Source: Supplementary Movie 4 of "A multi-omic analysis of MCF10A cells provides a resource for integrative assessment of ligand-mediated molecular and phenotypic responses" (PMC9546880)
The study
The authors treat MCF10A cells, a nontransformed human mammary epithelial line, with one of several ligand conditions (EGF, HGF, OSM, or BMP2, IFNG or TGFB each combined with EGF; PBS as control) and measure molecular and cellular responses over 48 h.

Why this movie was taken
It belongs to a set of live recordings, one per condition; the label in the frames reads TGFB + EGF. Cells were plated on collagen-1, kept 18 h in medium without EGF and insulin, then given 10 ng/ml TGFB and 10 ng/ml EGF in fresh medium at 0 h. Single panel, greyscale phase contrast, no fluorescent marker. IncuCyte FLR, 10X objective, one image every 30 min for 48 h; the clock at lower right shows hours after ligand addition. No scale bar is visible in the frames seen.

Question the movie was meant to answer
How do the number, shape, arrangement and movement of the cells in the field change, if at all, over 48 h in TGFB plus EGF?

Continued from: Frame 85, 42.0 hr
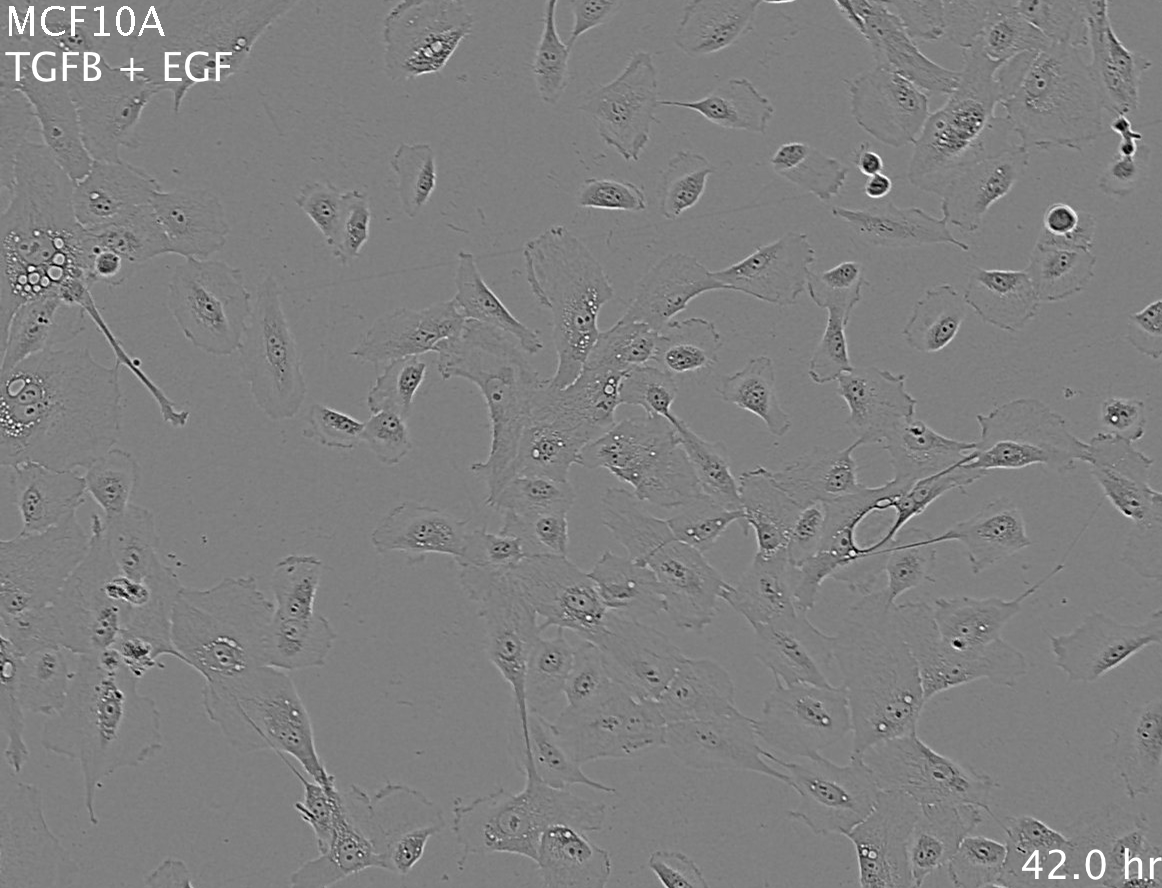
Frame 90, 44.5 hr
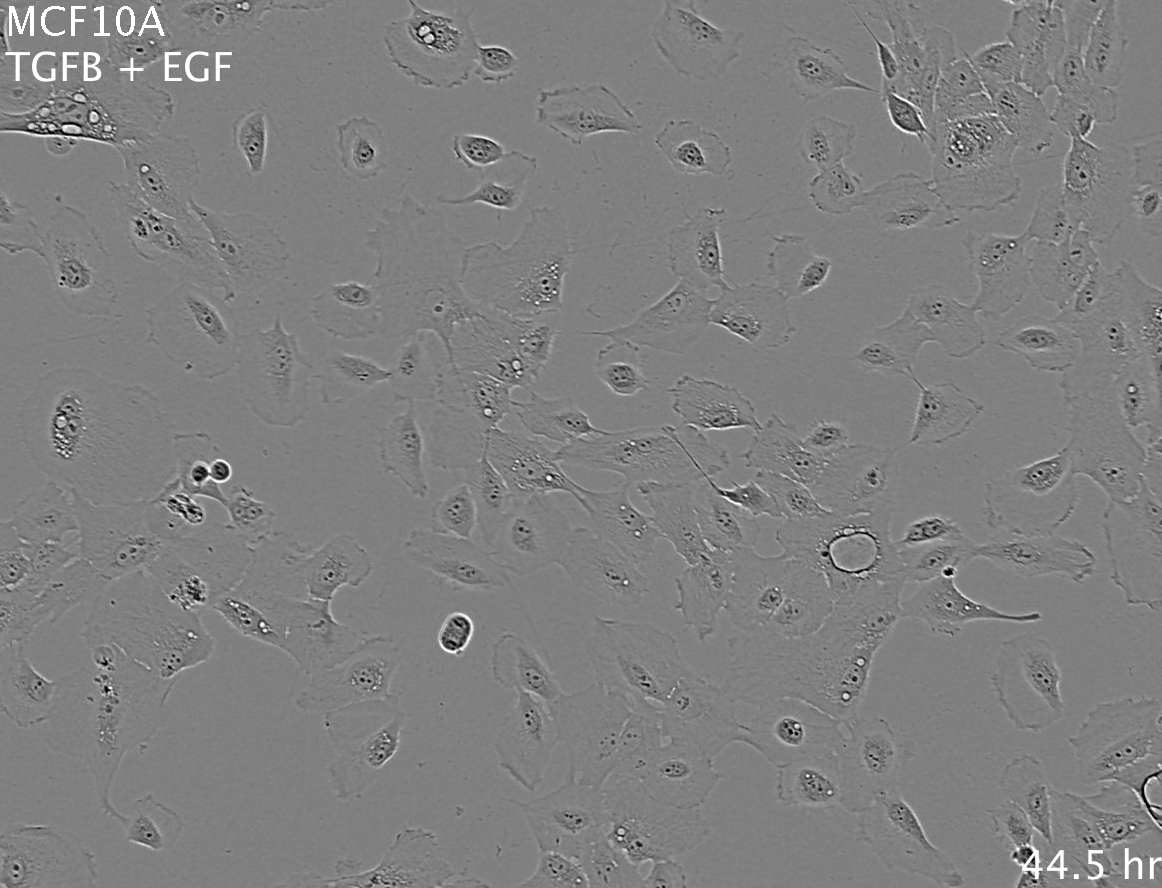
The cells keep cycling late into treatment, and the sheet absorbs divisions without becoming fixed. A central cell is still spread at 43 h, a rounded doublet at 43.5 h and two linked, spread daughters by 44 h, so rounding, cleavage and re-adhesion take about an hour. Doublets also appear left of centre and at the lower margin by 43.5 h, and an isolated round cell at 44 h is pinching by 44.5 h. Toward the lower right, a cell round at 43 and 43.5 h is replaced by two touching, spread cells by 44 h, so it probably divided too. The beaded bodies upper right respread into attached cells by 42.5 h, which excludes death there.

Tension is released elsewhere: the lower chain's thread stretches to its longest at 43 h and is gone by 43.5 h. The left-edge vacuolated cell retracts its tail by 43.5 h, then stretches along a smooth, taut edge.

The lower-right oval becomes a circle as its bordering spindle lets go. Broad cytoplasm of one spread cell, with a nucleus and a ring of small vacuoles, now surrounds it, so a giant vacuole or a hole through that cell is likelier than a gap between several.

Irregular bodies persist in the lower-left cluster, as blebbing, dead-cell remains or carried debris.

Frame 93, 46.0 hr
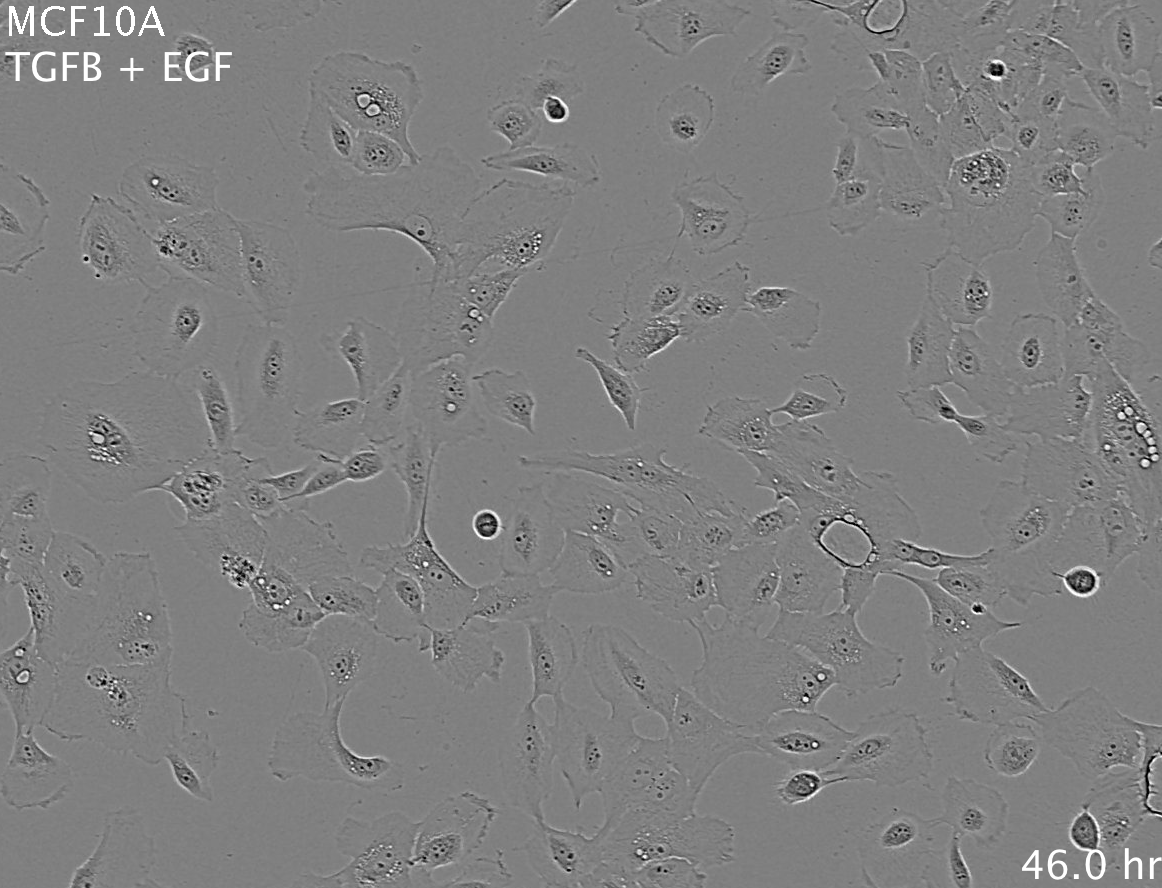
The cells still enter and finish mitosis at 46 h, so TGFB has not enforced arrest even late in treatment. A fan-shaped cell right of centre has left its partners and is spread at 45 h, cleaving at 45.5 h and two linked, flattening daughters by 46 h. A sheet cell above it rounds by 45 h, is a lobed doublet at 45.5 h, and has apparently become two spread cells back among their neighbours. The pinching cell from 44.5 h probably gave the linked pair seen nearby at 45 h. Two more cells are round by 46 h, one held by short tethers.

The left-edge vacuolated cell leaves view, while another at the right edge shows its vacuoles lined up along one side, probably pressed there by tension.

Beside the lower-left cluster, a bright doublet seen at 44.5 h respreads as linked spindles, so part of the brightness there is division. The granular clumps themselves hold together and ride on or in spread cells, which suggests carried or engulfed debris more than continuing death.

The circular space stretches back into an oval, still ringed by small vacuoles within one spread cell.

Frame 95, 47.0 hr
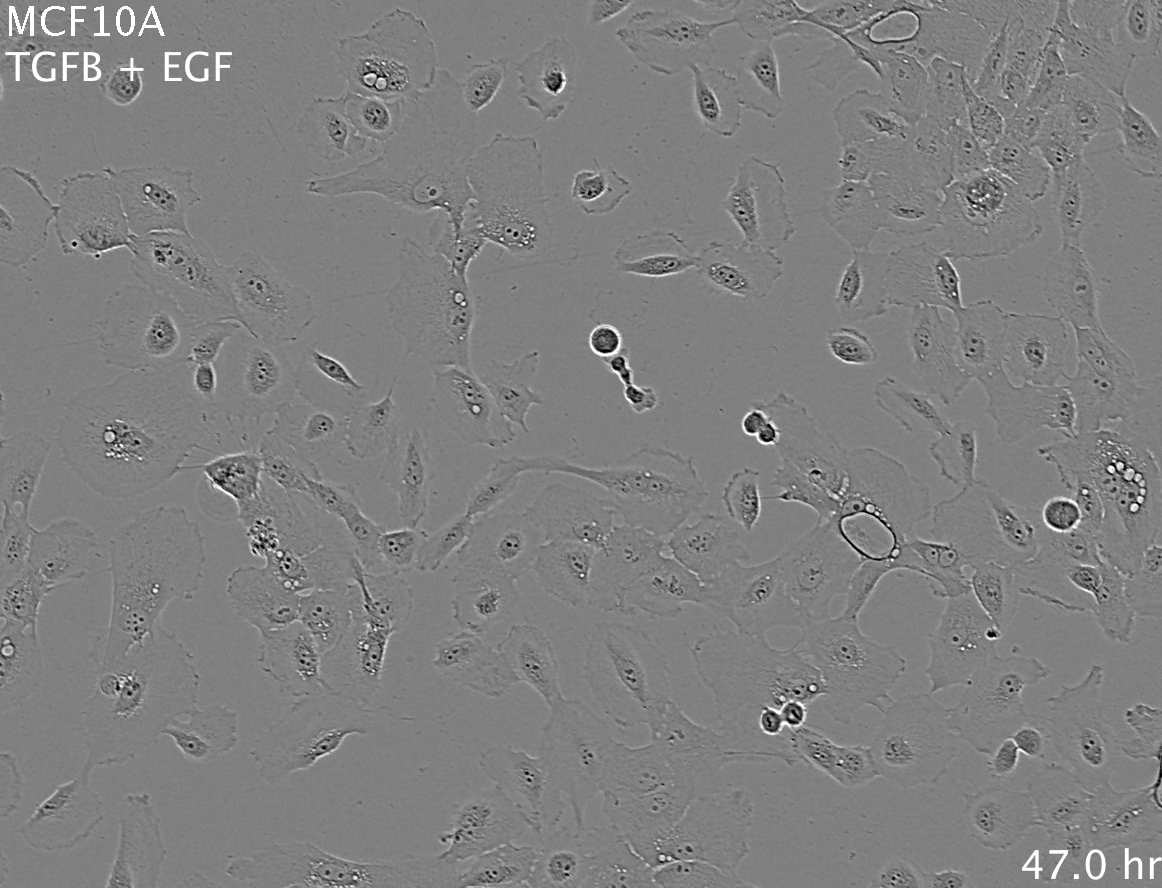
The cells pass through a late cluster of mitoses, several completing rounding, cleavage or re-adhesion within one half-hour. Both cells that were round at 46 h prove to be dividing: the central one gives a linked, flattened pair by 46.5 h, and the tethered one is a doublet then and respread by 47 h. At left, a spindle rounds by 46.5 h and is two joined cells by 47 h, again showing that elongation is not arrest. Cells around the lower-right group add further doublets, evidence against complete TGFB cytostasis.

In the upper middle, another spindle rounds at 46.5 h, but small, beaded bodies lie there at 47 h beside a newly rounded neighbour; blebbing division and death are both possible.

A granular left-hand cell pulls in its margin, leaving fine retraction fibres on the collagen. Actomyosin contraction probably drives this, though early mitotic rounding is possible. The lower chain's stretched tail also withdraws, so contacts remain under changing tension.

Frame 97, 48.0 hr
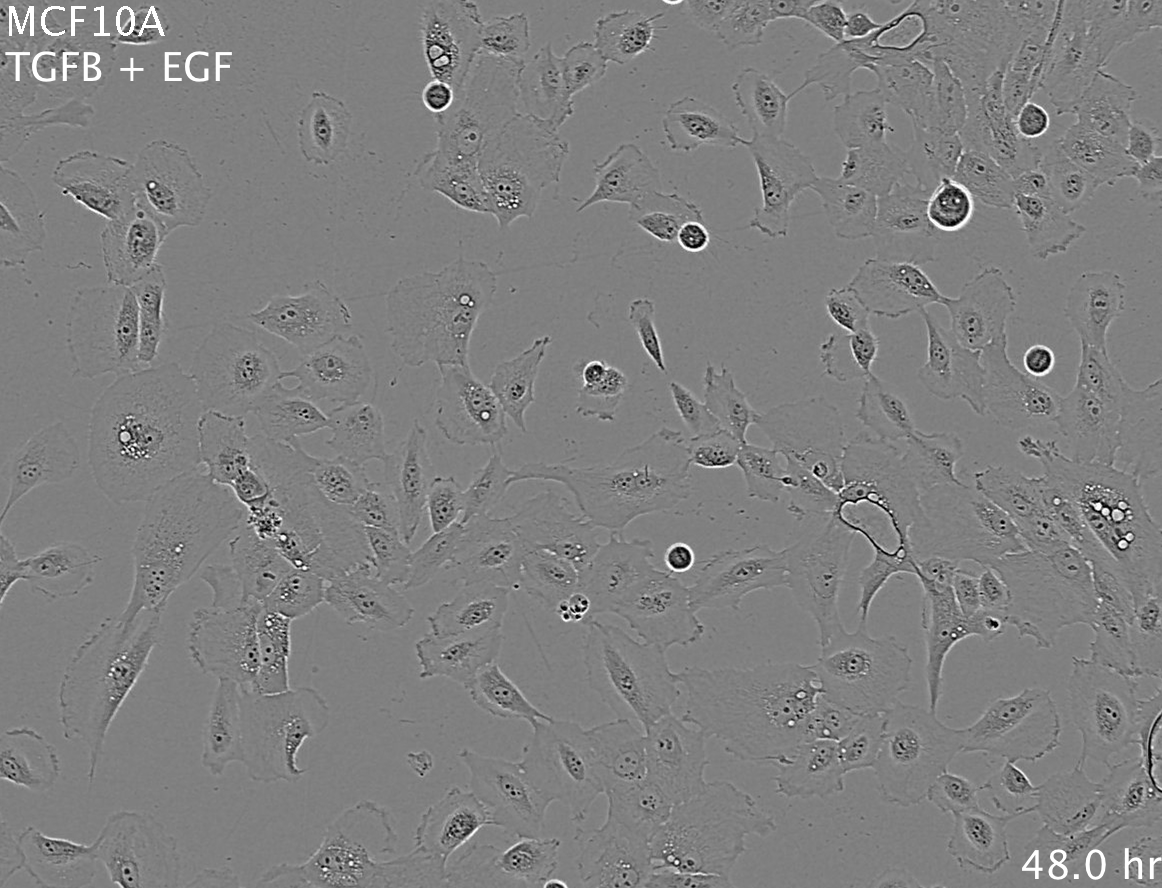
The cells end the 48 h still dividing and not settled. In the upper middle, the beaded bodies become a linked spindle pair by 47.5 h, so they were a blebbing division, not death. The round cell beside them cleaves at the same time, and its daughters are starting to respread at 48 h. Near the oval, a doublet at 47.5 h is two flat cells at 48 h. The granular left-hand cell also seems to yield two linked cells, making mitotic rounding likelier.

Several more cells are round at 48 h. The large granular one upper right is the vacuolated cell whose doublet at 37 h became one mass again; it has stayed one broad cell since, and may now be re-entering mitosis or detaching. A clump of bright spheres in the lower sheet may be death or blebbing. The oval buckles, still inside its one spread cell.

From roughly thirty cells, the field now holds about 150, mostly broader, in loose sheets and chains. Companion PBS cells stay few and almost static, so ligand-driven growth evidently outweighs any TGFB cytostasis; TGFB's separate share needs EGF alone.

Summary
MCF10A cells need EGF to survive, crawl and divide, whereas TGFB often slows epithelial growth, strengthens matrix adhesion and loosens junctions. At 0 h, the starved cells were few, and many were narrow spindles or rounded. By 6 h they had spread, protruded and pulled pairs apart, probably driven mainly by EGF. From 7 to 16 h they repeatedly broke and remade contacts, so scattering was reversible; long rods could also recoil or round up and divide. The first divisions, at 3 to 6 h, probably came from cells already past G1. Divisions then recurred throughout, from 8 to 48 h, so cytostasis was incomplete; more were seen later, but there were also more cells. As density rose, broad, flat cells formed larger groups, visible at the right edge by 28.5 h and across mid-field by 42 h. Cells still crawled, stretched tethers and opened gaps within these loose sheets, which never settled into a compact island by 48 h.

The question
The movie clearly answers what the cells in this field did, but only partly explains why. Cell number rises from roughly thirty at 0 h to about 150 at 48 h, through division and arrivals. Shape shifts from many narrow spindles to mostly broader, flatter cells, though elongated ones persist. Arrangement goes from scattered cells and pairs (0 and 16 h) through clusters (28.5 h) to loose sheets with gaps (42 and 48 h). Cells stay motile and exchange neighbours throughout. In the companion recordings, PBS cells stay few and almost static, and HGF cells build compact islands, so both the growth and the looseness depend on the ligands given. Cells given BMP2 plus EGF also scatter and then form sheets, so not all of this needs TGFB. One field without markers cannot establish EMT, and separating TGFB's effect needs EGF alone.

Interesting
Some cells carry large vacuoles yet remain attached and motile. One was already vacuolated at 0 h, as was a PBS cell, so the ligands are not required. A cell with large vacuoles rounded at 36 h and was probably two cells by 38.5 h, so vacuoles need not block division. Macropinocytosis, swollen endolysosomes or starvation stress are guesses; fluid-phase dextran uptake and LAMP1 labelling across all conditions would distinguish them.

A cell with two apparent nuclei kept them together from about 5 h to beyond 28.5 h. It probably became binucleate before ligand addition. TGFB causes binucleation through failed cytokinesis in hepatocytes [PMC5125678], and here a vacuolated cell was a doublet at 37 h, then one broad cell to 47.5 h, which may be such a failure. Nuclear and membrane reporters, filmed from before ligand addition and compared with EGF alone, would test both.

Two sharp-rimmed ovals stretch, shrink, round up and buckle. The left-edge one stays against one cell's nucleus as it shrinks to a slit and reopens (26.5 to 31.5 h), so it is probably a vacuole. The lower-right one is ringed by one spread cell from 43.5 h, so it is probably a giant vacuole or a hole through that cell. Holes through endothelial cells are lined by an actomyosin cable [PMC5490010], which would suit its tense outline. Confocal membrane imaging would identify them, and rim laser cuts or myosin inhibition would test tension.

